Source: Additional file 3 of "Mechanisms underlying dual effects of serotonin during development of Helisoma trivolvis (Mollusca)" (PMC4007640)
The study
This snail develops from first cleavage to juvenile inside transparent egg capsules, one embryo per capsule, many capsules per egg mass. The authors keep egg masses in drugs that act on different serotonin receptors, and compare the size, body form and behaviour of the embryos with untreated controls.

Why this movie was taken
It shows a living embryo treated with RS67333, an agonist of the mammalian 5-HT4 serotonin receptor. Treatment began at stage 19 (early trochophore) and the embryo was recorded after 84 h. In the dose used for the main comparison RS67333 was 2.5 µM; the caption does not give the dose for this movie. Companion movies show control embryos and one treated with another agonist. Single greyscale transmitted-light view, no fluorescent marker; the rounded outlines are egg capsules, with parts of neighbouring ones in view. No scale bar or clock; frame interval not stated. Of 946 frames about 473 are distinct, so many are repeats.

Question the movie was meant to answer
After this treatment, what does the embryo look like, and what movements, if any, do it and its parts make inside the capsule?

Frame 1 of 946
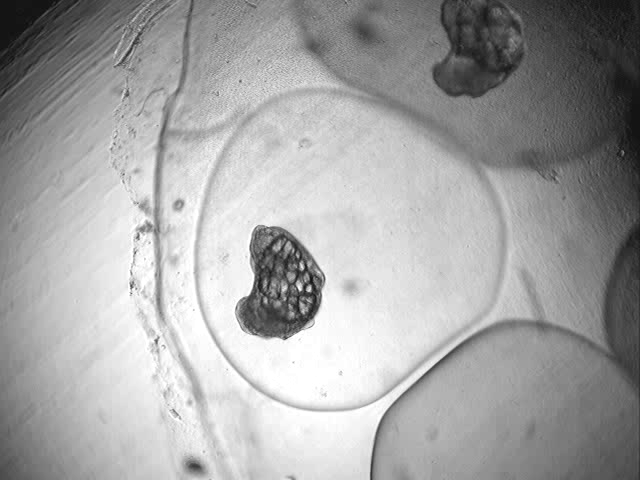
The system is a *Helisoma* embryo alone in its fluid-filled capsule, its food store and swimming chamber until hatching. Normally, cilia on the surface turn the embryo and stir the fluid, while large larval cells take up albumen by endocytosis and swell with it as foot, mantle, shell and head form. In this species serotonin from a pair of early neurons is known to help regulate that rotation and the pace of development (PMC11942300). Here RS67333, an agonist of the mammalian 5-HT4 receptor, has been present since early trochophore, so the movie asks what body was built and whether cilia or muscles still move it.

After 84 h the embryo is compact and bent, its long axis only about two fifths of the capsule's width. Much of its body is a network of large, clear compartments with dark borders, probably vacuolated albumen-storing cells, so uptake has likely occurred. Denser tissue forms a blunt lobe at each end of the concave side; one may be head-foot, but I cannot assign them. Untreated metamorphosing embryos in the companion movies also have clear compartments and a notch beside the head-foot, so these alone are not abnormal. The absence of a clear shell, eye or tentacle is more telling and suggests delayed or malformed development. A similarly indented neighbour suggests this shape is not unique. One frame cannot show whether cilia or muscles are active.

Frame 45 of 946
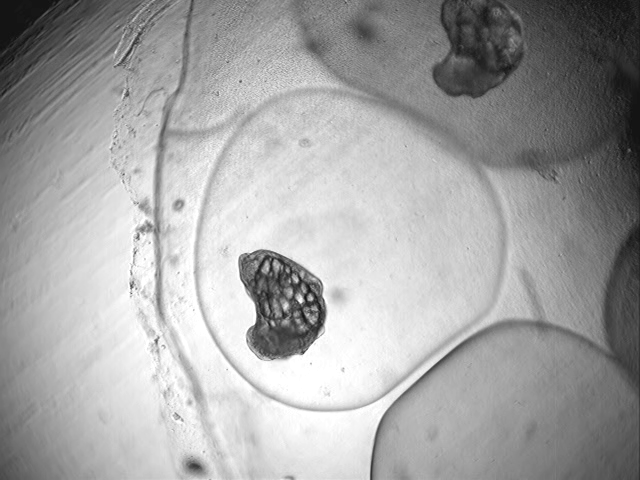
The embryo is alive to the extent that something is still propelling it: it turns and glides within its capsule, most likely driven by beating surface cilia. Its body pivots roughly 20 degrees while moving about an eighth of its own length past the nearby capsule wall, with a clear strip of fluid between. The capsule and the neighbouring embryo stay essentially in place, so this is not stage drift. The movement is smooth, without the sudden shortening or bending expected of a muscle twitch. An out-of-focus particle beside the embryo also drifts, which fits stirred capsule fluid, although individual cilia are not resolved and passive flow could contribute.

The two dense lobes and the indentation between them are largely preserved. Small changes in outline and in the pattern of clear compartments probably reflect a slight roll of the body. So this compact form coexists with what looks like working ciliary propulsion; without a frame interval or a matched control, I cannot say whether RS67333 alters its rate.

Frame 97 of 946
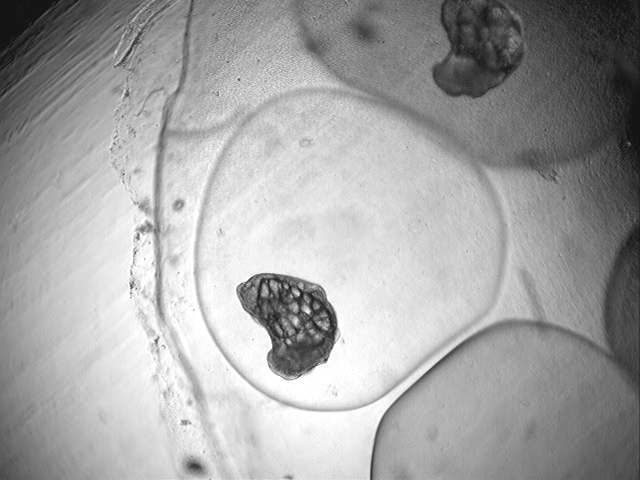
The embryo keeps up a slow, steady turn, pivoting roughly another 15-20 degrees while its body advances about a fifth of its length. The increments are even, with no pause, reversal or jerk, as expected from many cilia beating continuously rather than from muscle contractions. The out-of-focus particle moves only slightly, partly against the embryo's direction, and is then obscured as the body reaches it. This weakens the idea that one common current carries both, although flow may differ at the particle's depth.

Both dense lobes and the indentation persist. The lower lobe appears slightly narrower and the clear compartments shift in outline, probably because the body is rolling; I see no separate movement of a foot, head or mantle. The similarly shaped neighbour does not visibly turn, so propulsion may vary between embryos, or it may be pressed against something. Its stillness alone cannot show that RS67333 weakens ciliary beating.

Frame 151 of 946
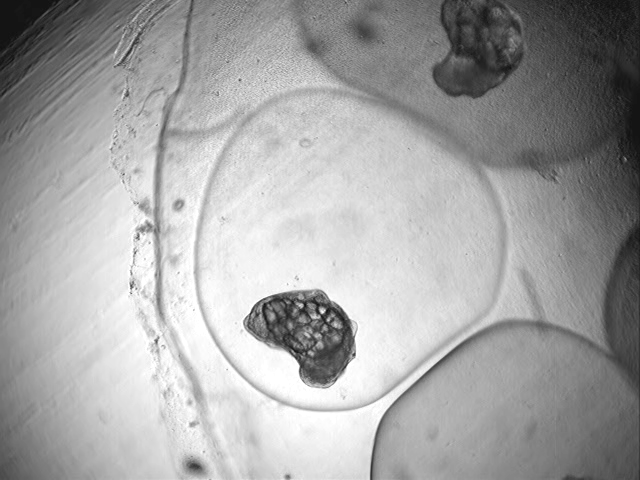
The embryo keeps propelling itself, and its surface now shows the best evidence yet for beating cilia. Small specks pass close along the convex side from near the lower lobe and collect over the opposite side of the back, sweeping roughly a quarter-turn around a body that pivots only about 20 degrees. If these are the same specks throughout, fluid is moving along the surface faster than the body turns, as an active ciliary layer would produce. This backward flow fits the embryo's small advance toward its lower lobe, but would not by itself explain the turn, so cilia elsewhere or the nearby wall probably contribute.

Turning stays gradual, and the bend and lobes persist without a clear contraction. A small, thin-walled, translucent bulge on the convex side shows more clearly, probably through a slight roll; it could be mantle or shell-forming tissue, or a fluid-filled blister. The neighbour remains still.

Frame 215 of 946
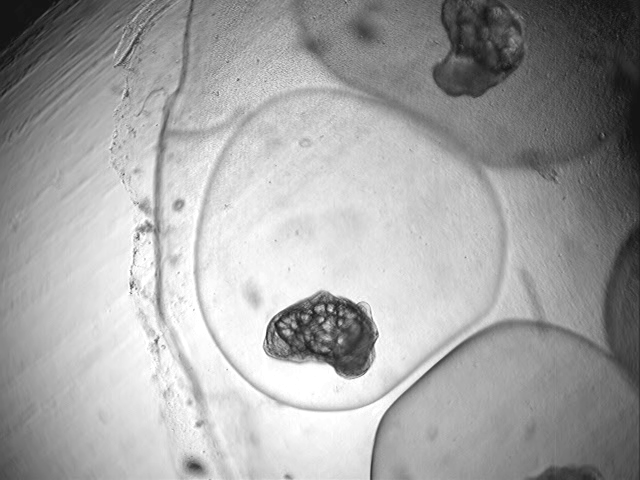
The embryo is probably still rowing itself around with surface cilia, and the fluid leaving its back supports this. The specks that swept along the body now move off it into the open capsule, slow as they go and start to curve toward the embryo's direction of travel. This fits a current that is fast near a ciliated surface, fades with distance and recirculates, although the body's own motion could also displace them. Meanwhile the embryo pivots another 20 degrees or so and advances about a fifth of its length, without a jerk. A blurred particle, probably the one hidden earlier, emerges behind it and drifts only slowly.

The indentation looks shallower, the back more peaked and the translucent bulge taller. All change gradually together, so a roll explains them better than contraction, though slow muscle bending is not excluded. In another neighbouring capsule, an embryo moves farther into view, so motion is not limited to this individual; the first neighbour remains still.

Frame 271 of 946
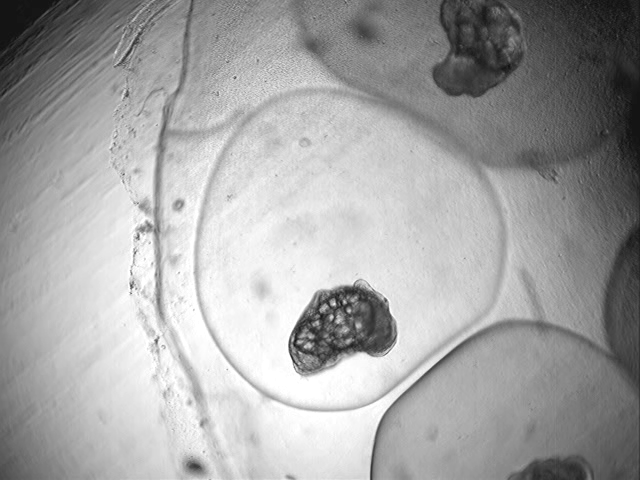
The embryo turns by more than its path around the capsule requires, so it probably generates its own spin rather than simply being steered by the wall. It pivots roughly 30 degrees and glides about a fifth of its length, while its position around the capsule centre changes by less than half that angle. Uneven ciliary thrust across a bent body could do this, making the wall's contribution, suggested earlier, look smaller, though a rotating current is not excluded. Progress is even, with no jerk or pause that would point to muscle.

The translucent bulge turns with the peaked back and stays the same distance from it, so it is part of the body rather than passing debris; whether it is mantle or a blister remains unclear. The indentation opens into an arch as one lobe foreshortens, most simply a continuing roll. Blurred material left behind drifts only slowly, so bulk flow there is weak. One neighbour moves farther into view; the other stays essentially still.

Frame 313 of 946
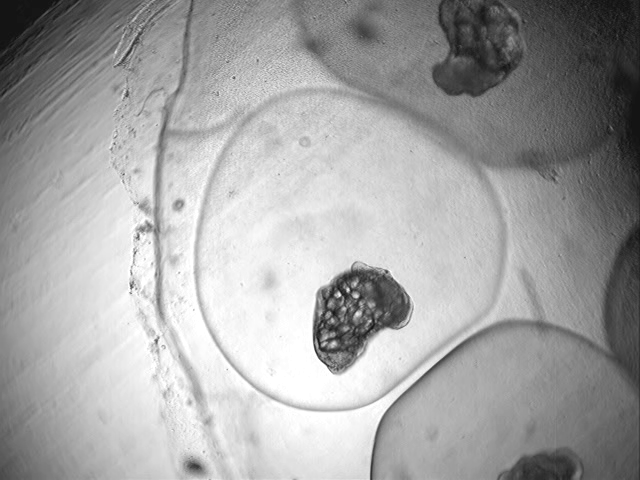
The embryo picks up pace as it swims into open fluid. It advances roughly a sixth of its length toward its darker lobe in fewer frames than before, about one and a half times its earlier pace, while its rate of turning hardly changes. So its forward drive and its turn need not rise together. Less drag away from the wall, a change in ciliary beating, or motion more nearly in the plane of view could each explain this. It pivots about 20 degrees, again somewhat more than its angular progress around the capsule, and uneven ciliary thrust remains the best explanation. The blurred particle behind the body drifts the same way, about half as far. It lies on the opposite side of the capsule, however, so one current rotating round the capsule would push it the other way; the embryo's wake or return flow is likelier.

The roll exposes a pale, finely granular cap on the trailing lobe, sharply separated from the large clear compartments. It is probably smaller-celled tissue that has not filled with albumen, so calling both lobes simply dense was too broad. The cap and translucent bulge turn with the body, with no clear independent bending or twitch. The partly visible neighbour keeps moving; the other remains nearly still.

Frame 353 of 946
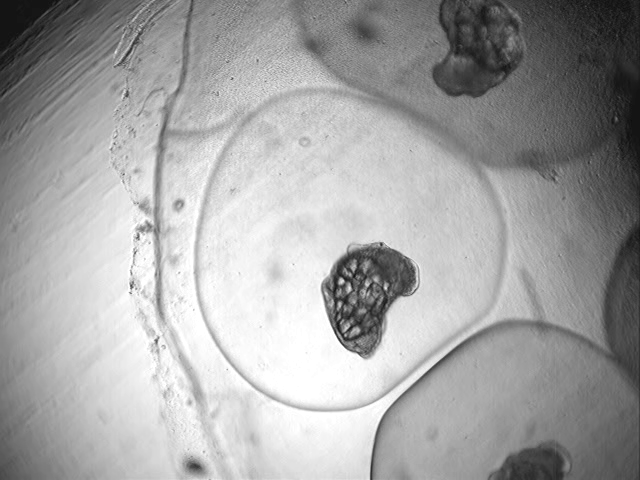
The embryo now swims at its fastest so far, heading away from the wall toward the middle of its capsule without losing its turn. It pivots about 20 degrees and advances nearly a fifth of its length in few frames, roughly one and a half to two times its pace along the wall, in even steps. So wall contact is not needed for steering, and continuous ciliary thrust still fits better than muscle. The turn only slightly exceeds its angular progress around the capsule, so this interval adds little to the case for independent spin. The blurred particle again moves in roughly the embryo's direction, nearly half as far, but on the other side of the capsule this takes it round the opposite way. That fits return flow or a wake, and does not support a rotating current shared by both.

The notch deepens, the granular lobe tapers and the clear compartments change outline, all gradually, probably as the body rolls. The translucent bulge now presents as a longer, low sheet along the back, less like a round blister, perhaps a mantle fold; it does not beat or retract. The partly visible neighbour keeps gliding and turning, while the other stays nearly still.

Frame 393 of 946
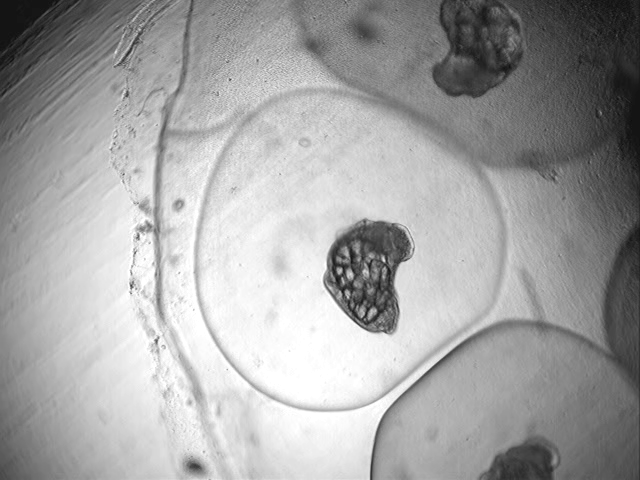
The embryo keeps swimming fast, dark lobe first, and moves well away from the wall, so it steers without help from it. It advances nearly a fifth of its length and pivots roughly 20 degrees in even steps, about equal to its angular progress around the capsule centre. The comparison therefore says nothing here about spin independent of its path; the body simply turns as its course bends, as a swimmer with thrust stronger on one flank would. The blurred particle creeps in roughly the same direction, less than half as far, on the other side of the capsule, which again fits return flow or wake better than a shared rotating current. A small speck beside the trailing half of the back drifts outward and slightly rearward, away from the body, which fits fluid shed by beating cilia.

The clear compartments realign and the notch becomes a smoother hook, while the translucent bulge fades behind the back, all gradually, so a continuing roll explains them better than contraction or retraction. The partly visible neighbour, still gliding, carries a similar thin-walled rim, suggesting a shared feature rather than one embryo's blister. The other neighbour stays in place, yet a faint cloud of material shifts beside its concave flank, so its capsule fluid is moving and its cilia may still beat.

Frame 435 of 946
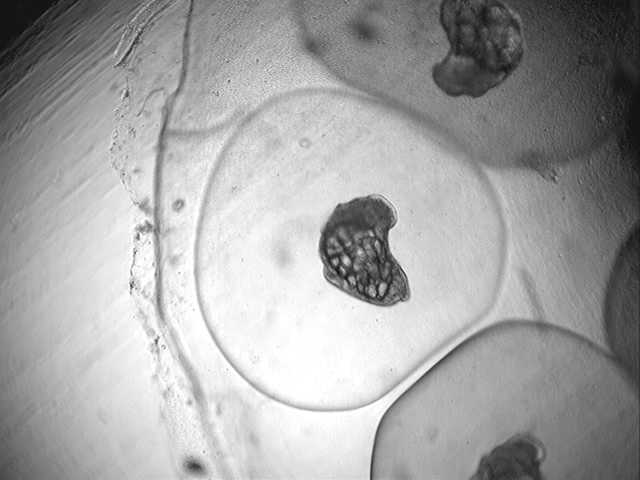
The embryo is most likely propelling itself through the middle of its capsule, which strengthens the case for ciliary thrust over a capsule-wide circulation. It advances nearly a fifth of its length, dark lobe first, and pivots roughly 20 degrees in even steps. A simple current rotating around the capsule would be weakest here, yet the embryo keeps almost its full pace. The blurred particle beside its back drifts slightly forward, whereas a circulation turning with the embryo should carry that side backward. Its direction now departs from the embryo's heading by about 40 degrees, so simple dragging along fits less well than a slow return flow.

The main clear compartments stay recognisable as the body turns, so the roll has probably slowed and most motion is now in-plane. A thin pale margin edges the dark lobe, probably surface epithelium seen side-on, but cilia remain unresolved. The trailing tip looks more pointed, though I see no twitch or sudden bend. The partly visible neighbour keeps gliding. The other does not move, but the faint cloud slides along its concave flank, which makes active cilia on this stationary embryo likelier.

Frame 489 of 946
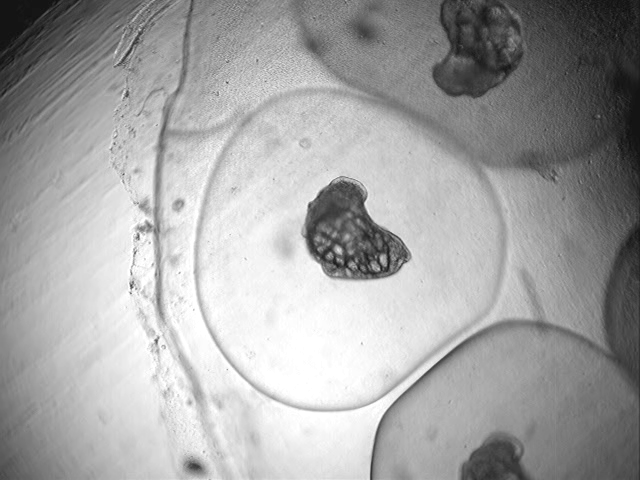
The embryo keeps swimming dark lobe first across the middle of its capsule, steadily curving toward its convex side, but its forward pace begins to fall. It advances nearly a fifth of its length in more frames than before and pivots about 25 degrees, without pause or jerk. Its turning rate hardly changes, so the slowing is not a general loss of drive; weaker forward thrust or some motion out of the plane of view could explain it. This close to the centre, progress around the capsule is no longer a useful comparison, but wall steering remains unnecessary. The body closes on the blurred particle, which creeps less than half as far and at a wide angle to the embryo's heading, so it is probably carried by slow return flow rather than pulled along.

The roll I thought had slowed is continuing: dark tissue spreads over more of the body, some clear compartments lose focus, and the notch opens as the trailing half broadens. A faint translucent bulge reappears on the back, so its earlier fading was probably a change of view. These changes are gradual, though slow muscle bending cannot be excluded. The gliding neighbour has a similar pale rim around its lobe; the other neighbour stays still.

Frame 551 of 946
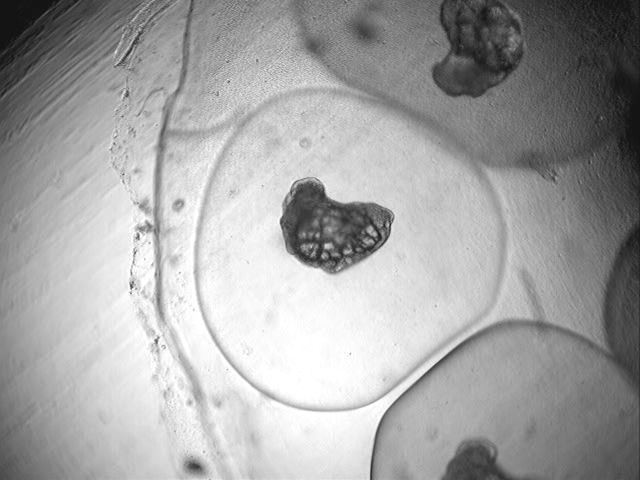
The embryo keeps swimming by what is most likely continuous ciliary thrust, now back near its earlier, slower pace although it is still in open fluid, so distance from the wall cannot alone have set its speed. Its two ends no longer seem to turn by the same amount. It advances about a sixth of its length while its long axis pivots slightly over 30 degrees. The trailing half swings round, yet the dark lobe changes direction much less and narrows into a knob, deepening the notch to almost a right angle. A roll of this bent body could explain this, and the trailing tip and clear compartments also shift steadily in outline. Slow muscle bending remains possible, but there is no twitch.

Both ends now carry a pale-edged, finely granular margin, probably smaller cells not filled with albumen, and the translucent fold again stands out along the convex flank. The blurred particle barely moves before the body covers it, so flow at its depth is weak and unlikely to carry the embryo. The neighbour with the similar rim keeps gliding; the other remains still.

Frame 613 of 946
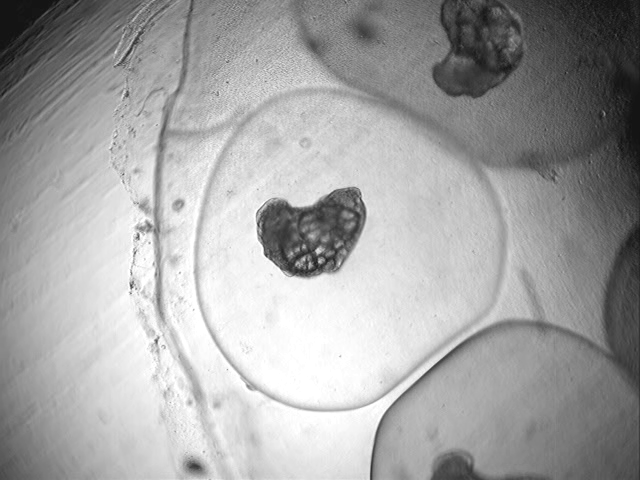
The embryo is still swimming under what is most likely steady ciliary thrust, and this interval favours a rolling, fairly stiff body over slow bending. It pivots about 30 degrees and glides roughly a fifth of its length, in even steps, toward the wall on its dark-lobe side. This time both lobes swing by similar amounts. The dark lobe broadens from a knob and the right-angled notch opens into a heart shape, so the unequal turning I noted earlier was probably a passing change of view.

A small speck in the open fluid off the convex side barely drifts, and not in the direction of the embryo's turn, which again argues against a capsule-wide rotating current, though its depth is unknown. A thin pale margin now edges both lobes and much of the convex flank, so some of it may be general surface epithelium rather than a local mantle fold. I see no twitch. The gliding neighbour continues; the other stays still.

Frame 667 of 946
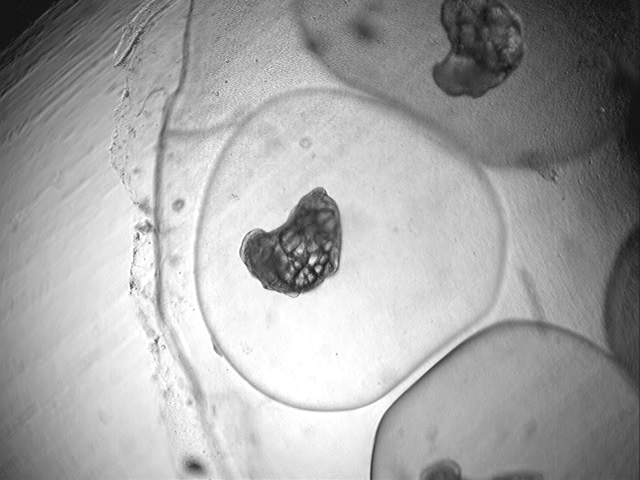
The embryo keeps swimming with its dark lobe leading, most likely by steady ciliary thrust. It glides about a fifth of its length toward the wall and pivots roughly 25 degrees, without a pause or jerk. Specks away from the body stay almost in place while the embryo moves off, so bulk flow is too weak to carry it. A small object on the capsule wall travels steadily against the embryo's turn, about twice as far as the embryo. It may be a tiny organism gliding along the outside, so I would not read it as capsule flow.

The trailing lobe tapers to a small knob and the convex compartments sharpen, both gradually, which fits a continuing roll better than contraction. The thin-walled bulge again stands out as a discrete dome on the convex side, so general epithelium alone does not explain the pale margin, as I suggested. One neighbour glides partly out of view, and the other stays still.

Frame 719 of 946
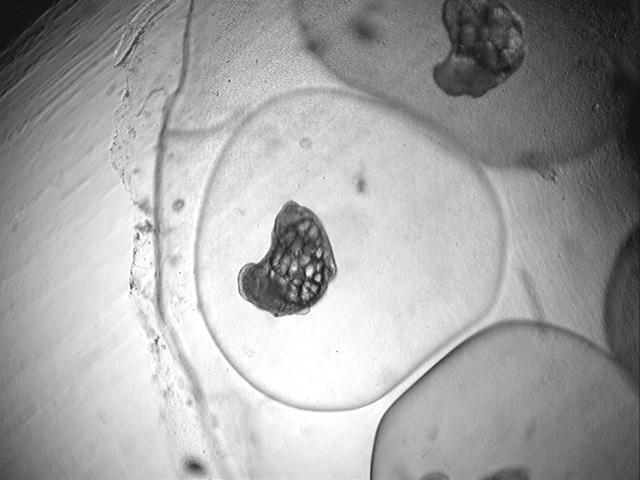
The embryo swims on under what is most likely ciliary thrust and now shows a plausible wake. A blurred particle, perhaps the one covered earlier, appears beside the trailing tip and drifts backward, slowing as it goes, while the embryo advances about a sixth of its length the other way. That fits fluid thrown rearward by surface cilia; a particle merely dragged along should follow forward. Specks farther off barely move.

The embryo pivots just over 20 degrees and its path bends to run alongside the wall, keeping its gap, so it turns without touching. The trailing lobe again shows a broad granular cap, and the notch opens into a smooth hook around the dark lobe. The thin bulge remains while a second pale-edged corner appears on the convex flank. These changes are gradual, favouring a roll, with no twitch. One neighbour keeps gliding out of view; the other stays nearly still.

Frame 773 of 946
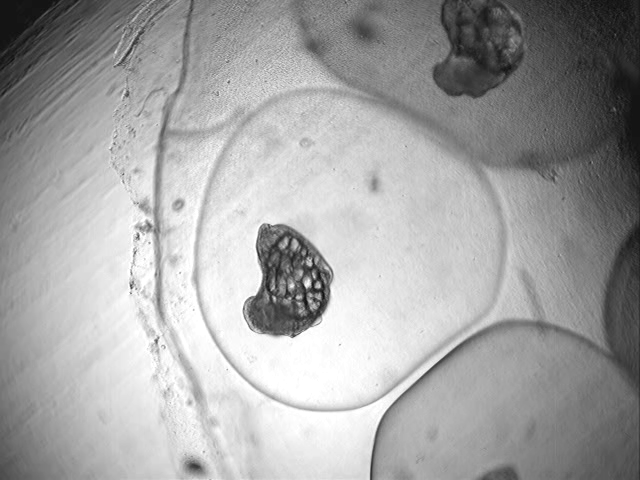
The embryo swims on as an almost rigid body, most likely under steady ciliary thrust, and this is the cleanest evidence so far against muscle shaping its outline. The trailing tip, dark lobe and thin convex bulge all swing about 20 degrees together, and the distances between them hardly change while the body advances about a fifth of its length. The mosaic of clear compartments is also mostly preserved, so the roll has nearly paused and the motion is mainly in-plane. The second pale corner turns with the body too, so it is attached tissue.

The turn only slightly exceeds the embryo's progress around the capsule, so it adds little evidence for independent spin. The blurred particle, however, now creeps sideways, opposite to the embryo's circuit, and slows, which fits fading or returning wake flow better than a shared rotating current. One neighbour glides farther out of view; the other stays nearly still. Neither lobe twitches or retracts.

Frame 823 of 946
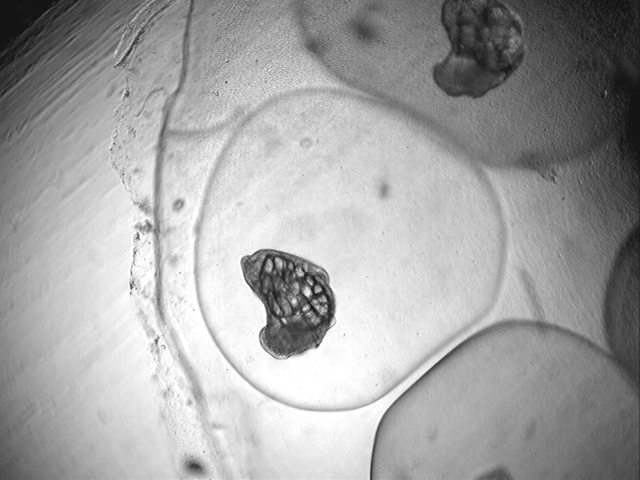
The embryo keeps swimming dark lobe first, and its own turn again outpaces its progress around the capsule, which supports uneven ciliary thrust rather than steering by the capsule. It pivots about 25 degrees and advances about a sixth of its length in even steps, while its position around the capsule centre changes by only about 12 degrees. Fluid still separates it from the wall.

The blurred particle, now far behind, creeps about a tenth of a body length, opposite to the embryo's circuit. After slowing earlier, it now moves at a nearly constant rate, so the wake has probably given way to a slow, steady return flow.

The trailing tip, dark lobe and pale convex corners turn almost together, and the same clear compartments remain recognisable. The tip becomes more beak-like and the thin margin behind it plainer, probably a slight roll, with no twitch. One neighbour stays still; too little of the other remains in view to judge its movement.

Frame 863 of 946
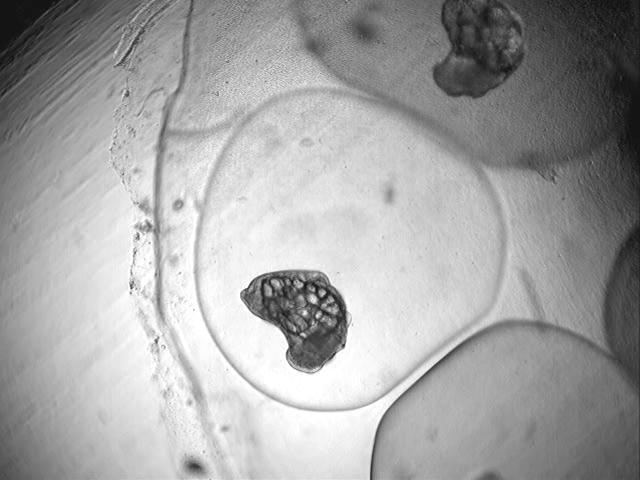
The embryo keeps swimming dark lobe first, and its spin again outpaces its circuit, so uneven ciliary thrust across the bent body remains the best explanation. It advances about a sixth of its length and pivots roughly 20 degrees in even steps, while its position around the capsule centre changes by only about half that. Fluid still separates it from the wall. The blurred particle far behind creeps less than a tenth of a body length, still against the embryo's circuit, consistent with weak return flow.

The beak-like tip, dark lobe and corner of the back turn by similar amounts and stay about equally far apart, arguing against muscle bending. A small thin-walled bulge beside the dark lobe becomes plainer, and the pale margin forms a longer sheet from beak to corner. Both emerge gradually, probably through a slight roll, and neither pulses; whether they are mantle or abnormal blistered epithelium remains unresolved. The fully visible neighbour stays still.

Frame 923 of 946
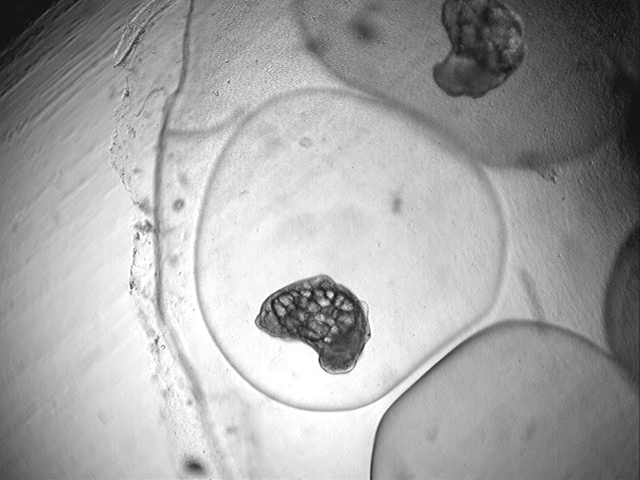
The embryo keeps swimming as a nearly rigid body, with its dark lobe and the adjoining convex flank leading, most likely under steady ciliary thrust. It advances about a fifth of its length and pivots roughly 20 degrees, about twice its progress around the capsule centre, without touching the wall. The blurred particle still creeps the opposite way round, so a shared rotating current is unlikely to drive this spin.

The trailing tip, dark lobe and peaked back turn together, with little change in spacing. A small dark spot on the flank turns with them, so it is attached or embedded rather than a free speck; whether it is pigment is unclear. The thin-walled bulge beside the dark lobe gradually appears taller while the tip blunts, probably through a slight roll.

The neighbour stays still. So far this embryo is compact, without an obvious shell, and moves as a whole with no visible independent movement of its parts; comparison with controls is still needed to attribute either feature to RS67333.

